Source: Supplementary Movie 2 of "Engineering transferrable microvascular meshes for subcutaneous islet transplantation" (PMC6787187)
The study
The authors mix human umbilical vein endothelial cells (HUVECs) with fibrin and culture them in the spaces between PDMS micropillars, where the cells organise into a net-like "microvascular mesh". They study how the mesh forms, its properties, and its use around islet-containing devices implanted under the skin of mice.

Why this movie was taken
It is part of the characterisation of the mesh, here its mechanical behaviour. A HUVEC mesh is poked with a glass pipette (6 µm according to the text). The view is a single panel in transmitted light, with no fluorescent marker described. The pipette is the thin straight line entering from the right. The large round outlines at the corners are presumably micropillars, but they are not labelled; the pillar size for this sample is not stated. In vitro characterisation was done after 2 days of culture. The frame interval and playback speed are not given and no clock is printed. A scale bar labelled 10 µm is printed at lower right.

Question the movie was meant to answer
How does the mesh respond mechanically when it is poked with a glass pipette?

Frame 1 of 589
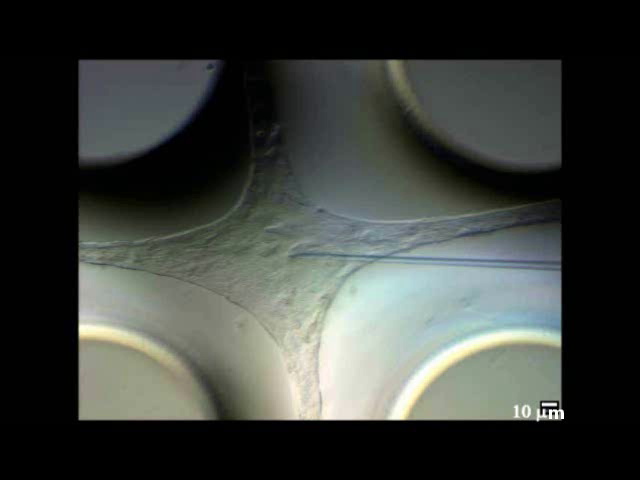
The HUVECs and their fibrin matrix form one continuous junction here, with four arms running out through the gaps between what are presumably PDMS pillars. Endothelial cells in fibrin typically grip the fibres through integrins, pull with actomyosin and bind one another through VE-cadherin junctions. As they compact the gel, the pillars limit its retreat, so a loose cell-gel mixture becomes a net of cords. None of these molecules is labelled; contrast comes from refraction in transmitted light, and individual cell borders cannot be resolved.

The tissue's shape suggests that it is under tension: its free edges curve smoothly inward between the arms, as expected when contraction is balanced by pull along the arms, and fine ridges in the node and right arm run roughly along them. Clear space separates the node from the pillars, so its anchorage probably lies beyond this view.

The poke tests whether this tissue yields, tears or springs back, and how far cell-cell and cell-matrix links spread a local load. The pipette tip already overlaps the node, with a small fold-like relief beside it, so contact is likely but its depth is uncertain. The edges are unbroken, yet this may not be a truly unloaded state.

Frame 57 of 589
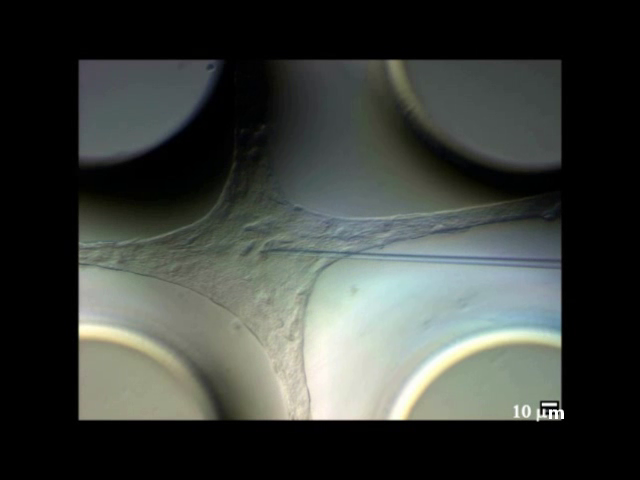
The junction takes the pipette's push as one connected sheet rather than letting the glass pass through it. As the tip advances by roughly 18 µm by the scale bar, landmarks in the node shift the same way by about 13–17 µm, features midway along the right arm keep up fully with the tip, and the arms above and below are dragged sideways, while the pillars stay put. That synchrony points to passive load transfer, probably through fibrin fibres and cell-matrix and cell-cell links, rather than cell migration. It also confirms the contact I called likely.

The strain is uneven. Ridges just ahead of the tip move less than the tip does, so the tissue there crowds together into sharper folds. Behind it, a feature of the right arm comes into view and no visible lag opens along that arm, so it is towed along as a unit, probably under tension. Some slip or penetration at the tip remains possible.

No edge tears. The tip has not withdrawn, so elastic recovery is still untested.

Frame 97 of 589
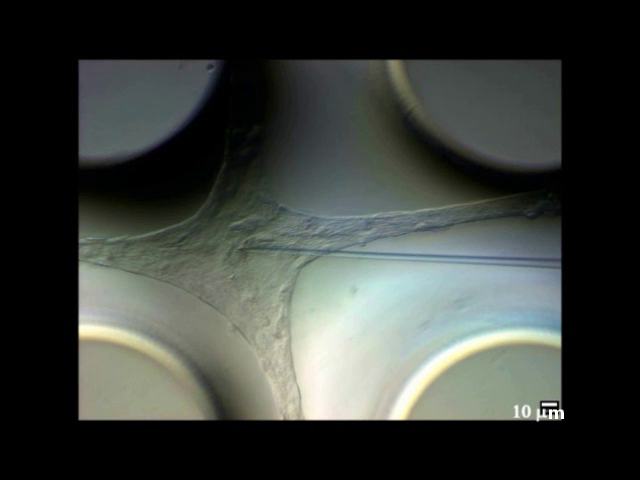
The junction is still carrying the load as one piece, but the tissue right at the tip is starting to give way. The pipette gains about 14–15 µm more, in gradual steps. The node and the far part of the right arm follow by about 10–13 µm, and the lower arm by less still toward the edge of the view, as expected if it bends about an anchor beyond it. The fold ahead of the tip is nearly overtaken, its gap shrinking from roughly 10 to 4 µm. Either the cell-fibrin material there is being squashed or the tip is sliding over or into it; one plane of transmitted light cannot separate these.

The right arm shifts about as far as the node, so within view it mostly slides along, and most of its stretch probably lies further out. The left arm, on the compressed side, shifts by only about 7 µm, so it is being shortened between the node and its anchor and may be slackening.

The edges remain continuous, without a sudden snap-back, so no rupture is visible. Recovery remains untested.

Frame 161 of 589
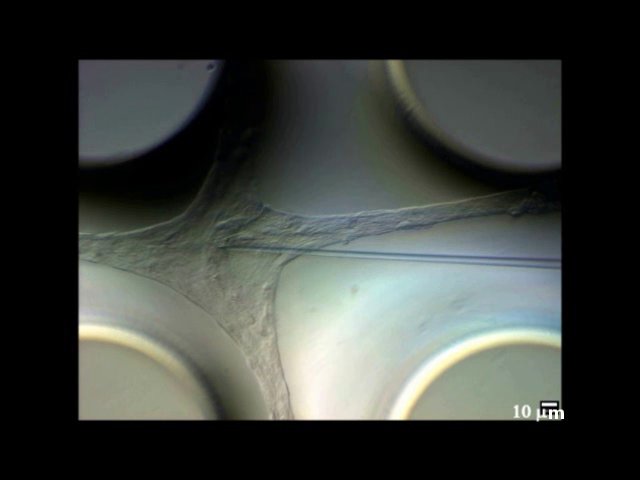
The pipette and the junction now travel almost as a unit, so the local give at the tip has not continued at the same rate. Over a steady advance of about 12 µm, landmarks in the node and on the far right arm follow by roughly 9–11 µm, and the fold ahead of the tip keeps about the same narrow gap. This weakens my reading that the tissue there was progressively giving way. More likely, the slack was used up and the crowded cell-fibrin material now transmits the push. Fibrin networks are known to stiffen with strain, but without a force reading that remains a guess here.

The load also seems to be focusing along a path: an oblique ridge sharpens between the tip and a kink in the node's upper edge, where the right arm begins, probably marking fibres and cells drawn taut. The lower arm still lags toward the edge of view, by about 6 µm, consistent with distant anchorage. The edges stay continuous; with no withdrawal yet, stored elastic strain and permanent deformation cannot be told apart.

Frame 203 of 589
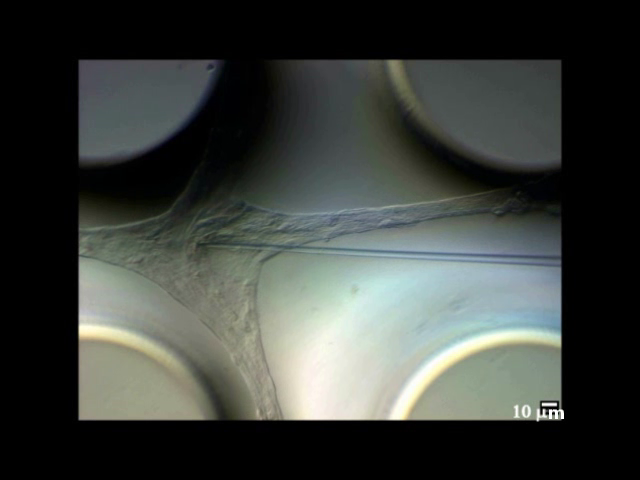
The junction continues to be towed as a unit, with the load spreading through the whole node. The tip advances about 13 µm in a steady creep, and the kink in the upper edge and the inner corner between the right and lower arms both follow by about 12 µm. The narrow fold at the tip persists, with ridges curving around it. This supports the tight coupling I inferred last time; fresh penetration would have let the tip outrun these landmarks.

The corner between the right and lower arms has become more angular, with a ridge-like band along its border. Probably the two trailing arms are pulling this free edge taut, aligning fibrin and cells along it. The far right arm follows by about 11 µm, so its visible part stretches by only a few per cent at most; the lower arm still lags toward the view's edge, at about 7 µm.

No edge breaks or recoils, so the tissue has tolerated this growing displacement, but its elasticity remains untested.

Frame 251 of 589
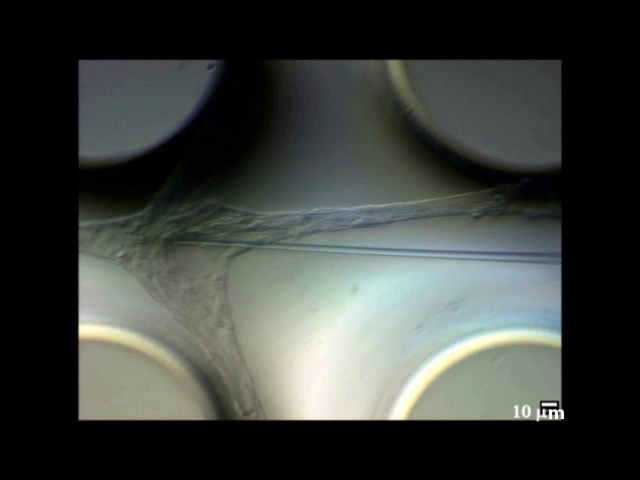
The junction keeps pace as the push quickens, so its cells and fibrin still act as one passive, load-bearing sheet. The tip gains about 22 µm, nearly half of it in the last third of the interval, and the upper-edge kink and the inner corner between the right and lower arms shift about 20–22 µm without obvious lag. Near the view's edge the lower arm again covers only a little over half that distance, as expected if it swings about a distant anchor.

The right arm's far bead-like feature moves only about 15 µm, so the trailing tissue has lengthened by a further 3–5% rather than just sliding along.

On the leading side, the free edge between the left and lower arms loses its smooth curve and bends into a blunt corner, with tissue bunched above it. The left arm is probably slackening and buckling, since thin cords resist pulling far better than compression. Parts of the node blur, so it may also be tilting out of focus. No tear is visible; recovery remains untested.

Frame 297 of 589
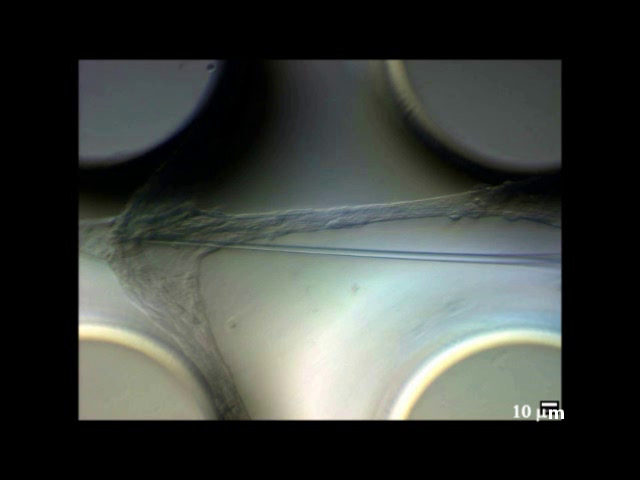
The junction keeps moving as one load-bearing piece, but the tissue ahead of the pipette is now crumpling. Over a fairly steady advance of about 17 µm, the upper-edge kink and inner corner follow by roughly 17–20 µm, so the tip is still well coupled to the node. The blunt corner on the leading edge moves only about 8 µm and steepens into a crease where the left arm meets the node. This strengthens the buckling reading: the cell-fibrin sheet is probably folding, though tilt or overlap in depth could contribute.

The far right arm again lags, moving about 14–15 µm, suggesting another couple of per cent of stretch. The lower arm moves about 10 µm near the view's edge, toward the neighbouring pillar; contact cannot be confirmed.

A small particle stays put as the lower arm's border moves away from it, so it is not being carried with the tissue. That fits a locally suspended cord, without proving it. No tear appears, and recovery remains untested.

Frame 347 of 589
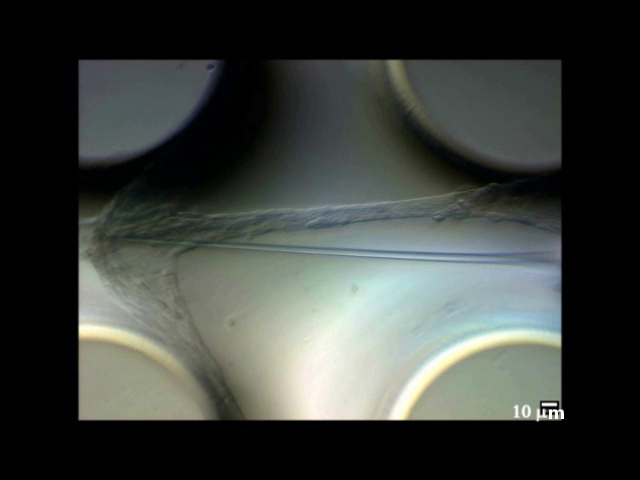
The junction still moves as one load-bearing piece, but its crumpled leading side is now carried along more than it is being folded further. Over a steady push of about 15 µm (the tip is hard to pick out among the folds), the inner corner and upper-edge kink follow by about 15–16 µm. The creased corner beside the left arm moves about 12 µm, against 8 µm before, while the tip gained slightly less. Probably the easiest folding has been used up and the compacted cell-fibrin material now passes more push forward, though the left arm could simply be giving way beyond the view.

The trailing tissue continues to lengthen: features on the far right arm move only about 10–11 µm, suggesting another 2–3% stretch. The lower arm, about 6 µm at the view's edge, is being drawn more obliquely alongside the neighbouring pillar; if it touches, the pillar could become a new support.

No gap opens and no edge recoils. Recovery remains untested.

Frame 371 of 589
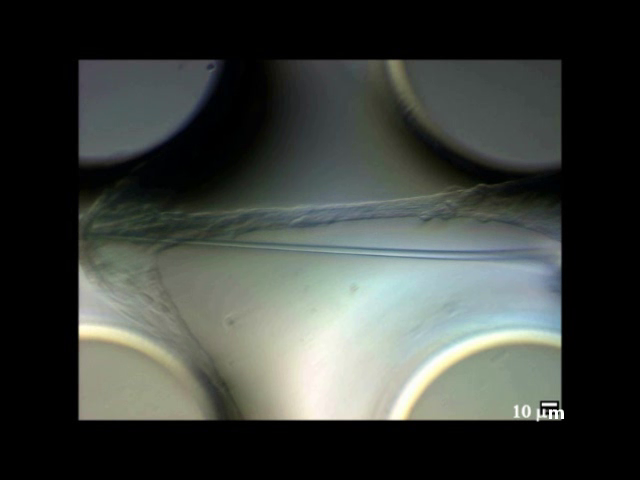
The pipette is still towing the junction as one load-bearing piece, and the tissue ahead of the tip now seems to work like a sling. The inner corner and upper-edge kink advance fairly steadily by about 12–13 µm. A curved, crease-like band wraps the leading side, running from the upper arm toward the lower one. Cells and fibrin there are probably drawn taut around the tip while the left arm stays slack. That arm and the tip have nearly left the view, so penetration there can no longer be judged well.

The far right arm moves about 9 µm, which implies another 1–2% of stretch, close to measurement error.

The lower arm moves only about 2 µm at the view's edge, a smaller share of the node's travel than before, and on the opposite side the leading border of the upper arm has swung close to the rim of its own pillar. Both arms may therefore be starting to bear on these pillars, though either could instead be passing above or below.

The visible edges stay continuous, without recoil. Recovery remains untested.

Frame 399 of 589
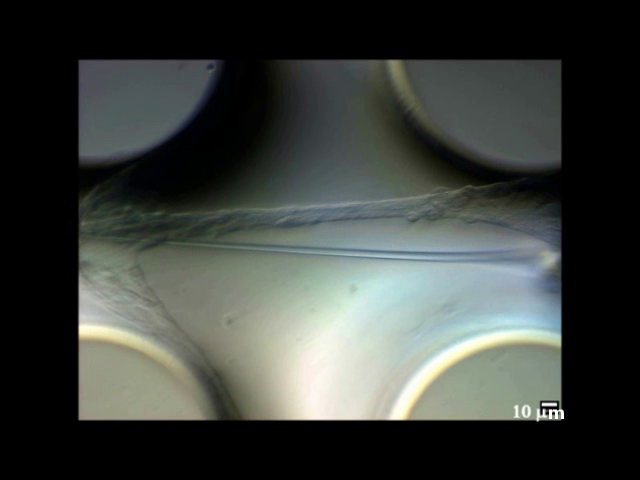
The junction is still being hauled forward as one load-bearing piece, and the strain is now clearly graded along its trailing side. The inner corner moves about 13–14 µm at a fairly steady pace, features midway along the right arm about 11 µm, and the far right arm only about 8 µm. That gradient means another 3–4% lengthening, clearer than in the last interval. Fibrin fibres, and the cells gripping them, are probably being drawn into line with the pull, though the fibres themselves are not resolved.

The lower arm barely shifts at the view's edge, by about 1 µm, while its upper end swings forward with the node and its ridges lie more obliquely beside the neighbouring pillar. The upper arm's leading border now lies almost against the rim of the opposite pillar in projection. This strengthens the idea that the pillars, or anchors near them, hold both arms, but contact in depth cannot be confirmed.

The tip and most of the sling-like leading band have left the view, so penetration or tearing there can no longer be excluded. The visible edges stay continuous, and recovery remains untested.

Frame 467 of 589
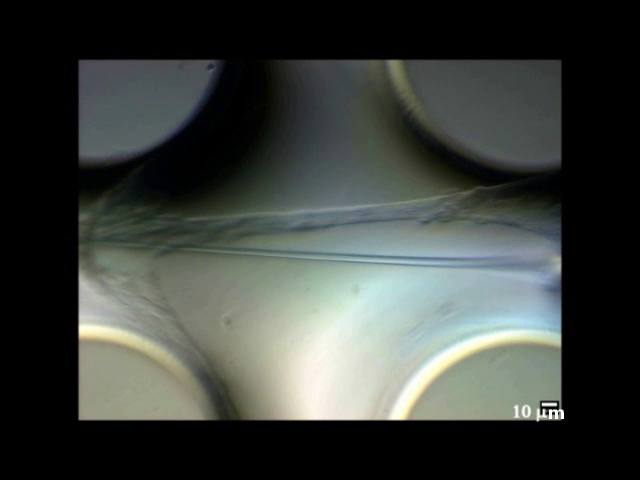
The junction has now begun to recoil, the first sign that the mesh stores the pipette's work elastically. The push first slowed and stopped near frame 440, after carrying the node roughly 8–9 µm further. The pipette then crept back and, from about frame 457, withdrew quickly, by at least 14 µm; the inner corner and the far right arm reversed together with it, without visible lag. Relative to the previous note, the inner corner is now back by about 10 µm and the far right arm by about 7–10 µm. Measured from the peak the corner has returned about 19 µm and the far arm about 13 µm, so the arm has given back what it last gained.

The arm stays straight as it shortens, suggesting that stretched fibrin and the cells' tensed cytoskeletons are pulling the node back. Tissue stuck to the glass could also be dragged, so recoil is not yet proven to be free. Meanwhile, the lower arm swings back above its nearly fixed stretch beside the pillar.

The sling-like band re-enters view, apparently continuous, making a large tear there less likely. Most displacement remains, so full recovery is untested.

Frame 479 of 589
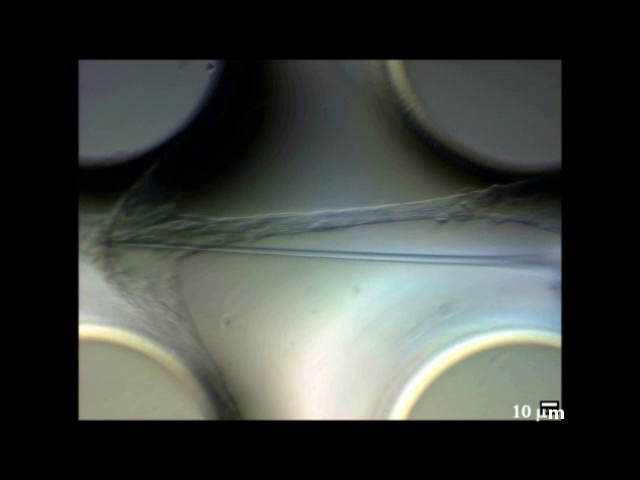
The junction keeps recoiling with the withdrawing pipette, and its shape now favours elastic pull by the tissue over dragging by the glass. The inner corner between the right and lower arms retreats fairly steadily by another 16 µm or so. The sling-like band follows by roughly 12–13 µm, with the tip still nested in its forward-pointing apex. Stuck tissue being dragged would tend to dimple the band back along the pipette or slacken the right arm, and neither is visible. The upper, right and lower arms are therefore probably pressing the band onto the tip, though some adhesion could coexist.

The far right arm moves about 11 µm, so the arm shortens by roughly 3% while staying straight, as expected if stretched fibrin and tensed cells give back stored strain. The lower arm swings back at its node end but shifts only about 3 µm at the view's edge.

The band appears continuous as more of it returns, which further argues against a large tear. Most displacement remains, so full recovery is untested.

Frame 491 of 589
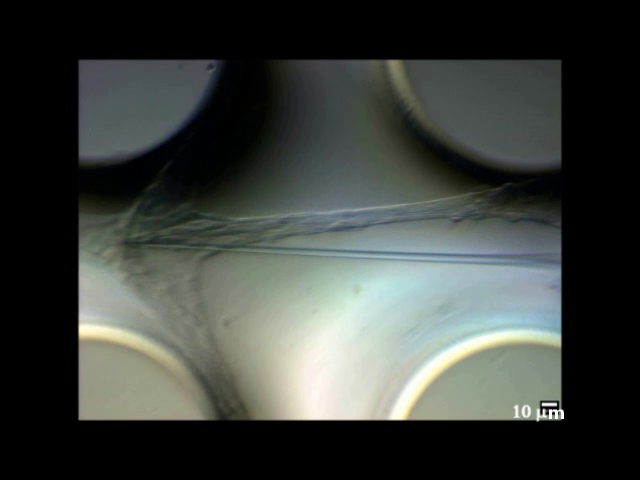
The junction keeps recoiling with the withdrawing pipette, now partly retracing the way it deformed on the push. The tip and the sling-like band around it retreat by roughly 10–11 µm, a little faster toward the end. The upper-edge kink returns about 11–12 µm and the inner corner about 15 µm, so the trailing tissue keeps up with the glass or slightly leads it. That fits elastic pull by taut fibrin and cells better than passive dragging by stuck tissue, though the difference is near measurement error and adhesion is not excluded.

The far right arm follows by about 9–10 µm and stays straight, so it shortens by roughly another 3%. The lower arm now moves about 6 µm at the view's edge, more than in the last interval. Its restraint near the pillar is probably easing as the load falls, reversing the late-push behaviour.

More of the left arm and its base returns, still attached and without a visible gap. With the tip still nested in the band, free recovery remains untested.

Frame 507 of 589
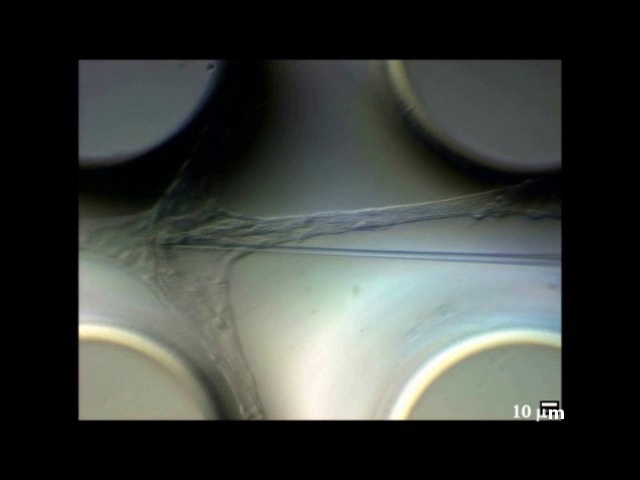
The junction keeps recoiling with the withdrawing pipette, and the side that had been crumpled is now unfolding. The tip and inner corner retreat by roughly 20–22 µm at a fairly steady pace, the upper-edge kink by about 17–19 µm. The leading edge, once a blunt, bunched corner, opens back toward a smooth curve as more of the left arm returns. Its buckling therefore looks largely reversible, probably because the opposite arms reload it, though a crease still runs along the sling-like band.

The far right arm moves about 15 µm, so it shortens by perhaps another 3%, giving back stored stretch while staying straight. The tip is now within a few micrometres of its place at frame 251, and the inner corner and far right arm lie within about 1–3 µm of where they were then. The cell-fibrin tissue is thus retracing its path with little visible lag. Near the view's edge the lower arm again covers about half the node's travel, so any late hold by the pillar was temporary.

The lower arm's border sweeps back across a small particle, which creeps about 3 µm the opposite way; the particle is therefore not attached to the tissue, fitting a suspended cord. The tip no longer lags the tissue, so tension and adhesion remain hard to separate.

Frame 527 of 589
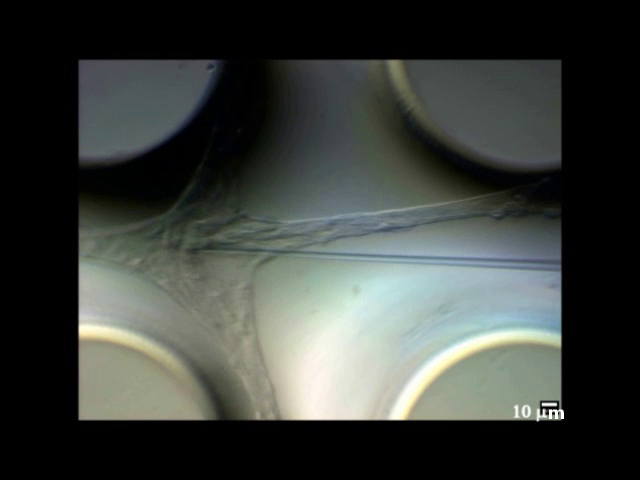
The junction keeps recoiling, and the packed tissue around the pipette is starting to spread apart. Over a fairly steady withdrawal of about 19 µm, the inner corner follows by about 18 µm but the upper-edge kink by only about 14 µm. The sling-like band trails the tip, so the tightly packed folds around it open. The tip also outran the tissue ahead of it early in the push, so this may be that local compression reversing; slip along the glass or a viscous lag in the cell-fibrin material could look similar.

The crumpled side keeps relaxing: the left arm's two borders now run in smooth, concave curves into the upper and lower arms, probably as balanced tension returns. The far right arm moves about 12 µm, giving back perhaps another 3–4% of stretch, and the lower arm moves about 10 µm at the view's edge.

By summing intervals, the node has recovered very roughly 60% of its travel without a visible tear. With the tip still in the tissue, free recovery and residual deformation remain untested.

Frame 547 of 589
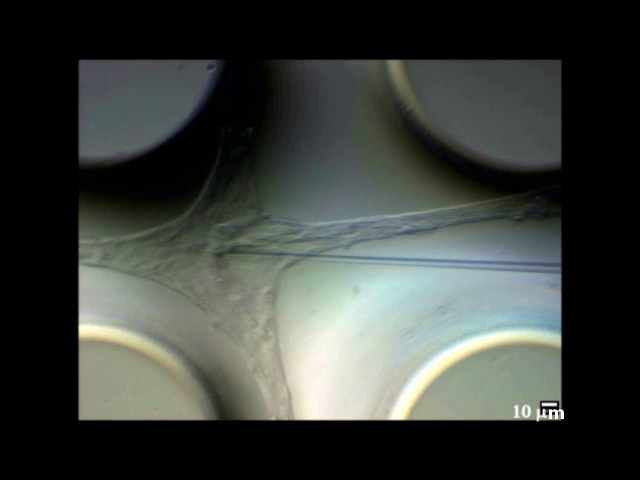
The junction is still recoiling, and its four arms are returning toward the smooth, balanced shape they had before the push. The upper-edge kink and inner corner retreat fairly steadily by about 14–15 µm, bringing the node's recovery to very roughly three quarters of its travel. The upper arm swings back by about 8–9 µm where it passes the pillar, and the lower arm by about 10 µm near the view's edge. The far right arm moves about 12 µm, so it returns perhaps another 1–2% of stretch.

The pipette again outpaces the node slightly, at about 17–18 µm, which supports loosening of the packed material around the tip. Yet a small dark pucker beside the tip travels back with it, so some tissue probably still clings to or surrounds the glass, and adhesion may share in the return.

The left arm's borders are smooth and unbroken, suggesting its buckling left no large tear. Free recovery awaits release.

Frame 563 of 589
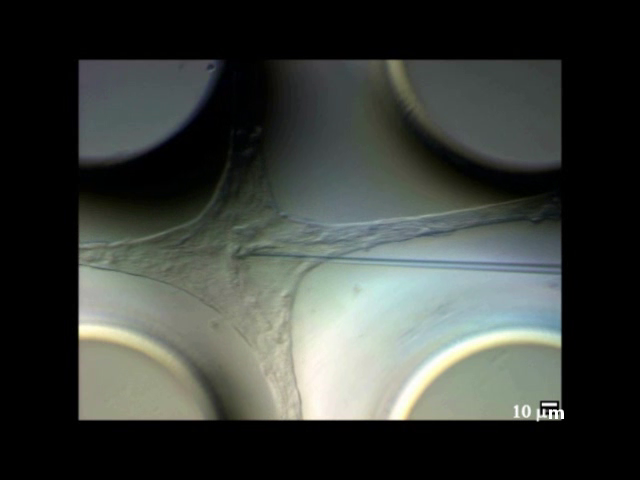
The junction keeps recoiling at much the same pace, and its return is now closer to a near-rigid swing than to a release of local strain. The upper-edge kink and inner corner retreat steadily by about 12–14 µm, bringing recovery to very roughly 80% of the node's travel. The far right arm follows by about 11–12 µm, so any further shortening is about 1–2%, near measurement error. Most of its stored stretch has probably been given back. The upper and lower arms swing by about 5–6 µm toward their distant anchors.

The tip moves about as far, and a hooked fold and pucker stay beside it. Loosening around the glass has therefore slowed, and adhesion may still contribute to the pull.

The lower arm has now swung its whole width past the small particle, exposing it beyond the other border. The particle has drifted slowly the other way throughout the recoil rather than following the tissue. This strengthens the reading of a suspended cord with the particle at another depth. The left arm is smooth and unbroken; free recovery still awaits release.

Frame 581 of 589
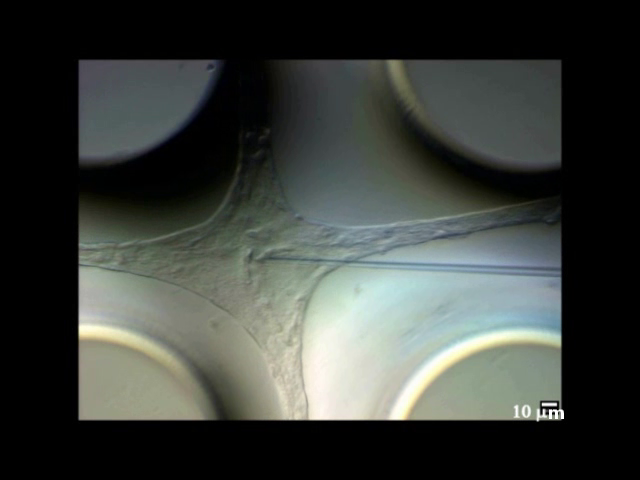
The junction is still swinging back, but the tissue around the pipette is letting go a little more. The tip withdraws by about 12–13 µm, while the dark pucker just ahead of it follows by only about 7–8 µm, so the gap between them widens by a few micrometres and the hooked fold is left trailing ahead of the glass. The pucker now lies close to where an oblique fold ran ahead of the tip early in the push, judged against the ridge beside it, so it may be that same fold re-emerging as the gap closed then opens again. Partial slip along the glass could look the same. Either way the tissue is returning without being locked to the tip, which weakens adhesion as the main driver. Residual tension in the arms is the likelier pull.

The upper-edge kink, inner corner and far right arm return by about 9–12 µm, so the right arm hardly changes length. The upper arm swings by about 5–7 µm and the lower arm by about 4–6 µm at the view's edge. By summed intervals the node has recovered very roughly 90% of its travel, with all four arms continuous. The tip still overlaps the node, so unaided recovery remains unseen.

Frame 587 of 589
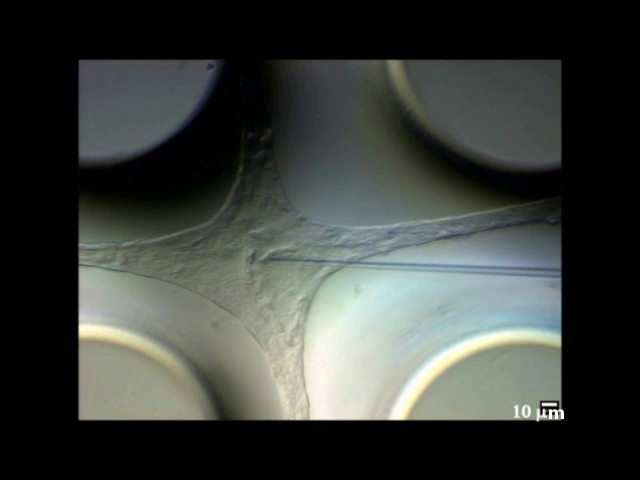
The junction is still drifting back toward its starting position, but only slightly. The upper-edge kink, inner corner and the pucker by the tip each return by roughly 1.5–2 µm, a slower rate than before, and shifts in the lower arm near the view's edge are close to measurement error. The glass moves about as little, so the tissue could be nearing mechanical balance or simply following a slowing pipette; this is not evidence of a viscous tail.

The gap between tip and pucker hardly changes, so the slip seen last time has not clearly continued, and some adhesion could still contribute.

All four arms remain continuous with smoothly curved borders. Overall, this movie supports a cohesive, extensible cell-fibrin network that recovers most of its displacement, probably through tension retained in fibrin and the cells' cytoskeletons. With the tip still overlapping the node and no force reading, fully unaided recovery, stiffness and small permanent damage remain unresolved.

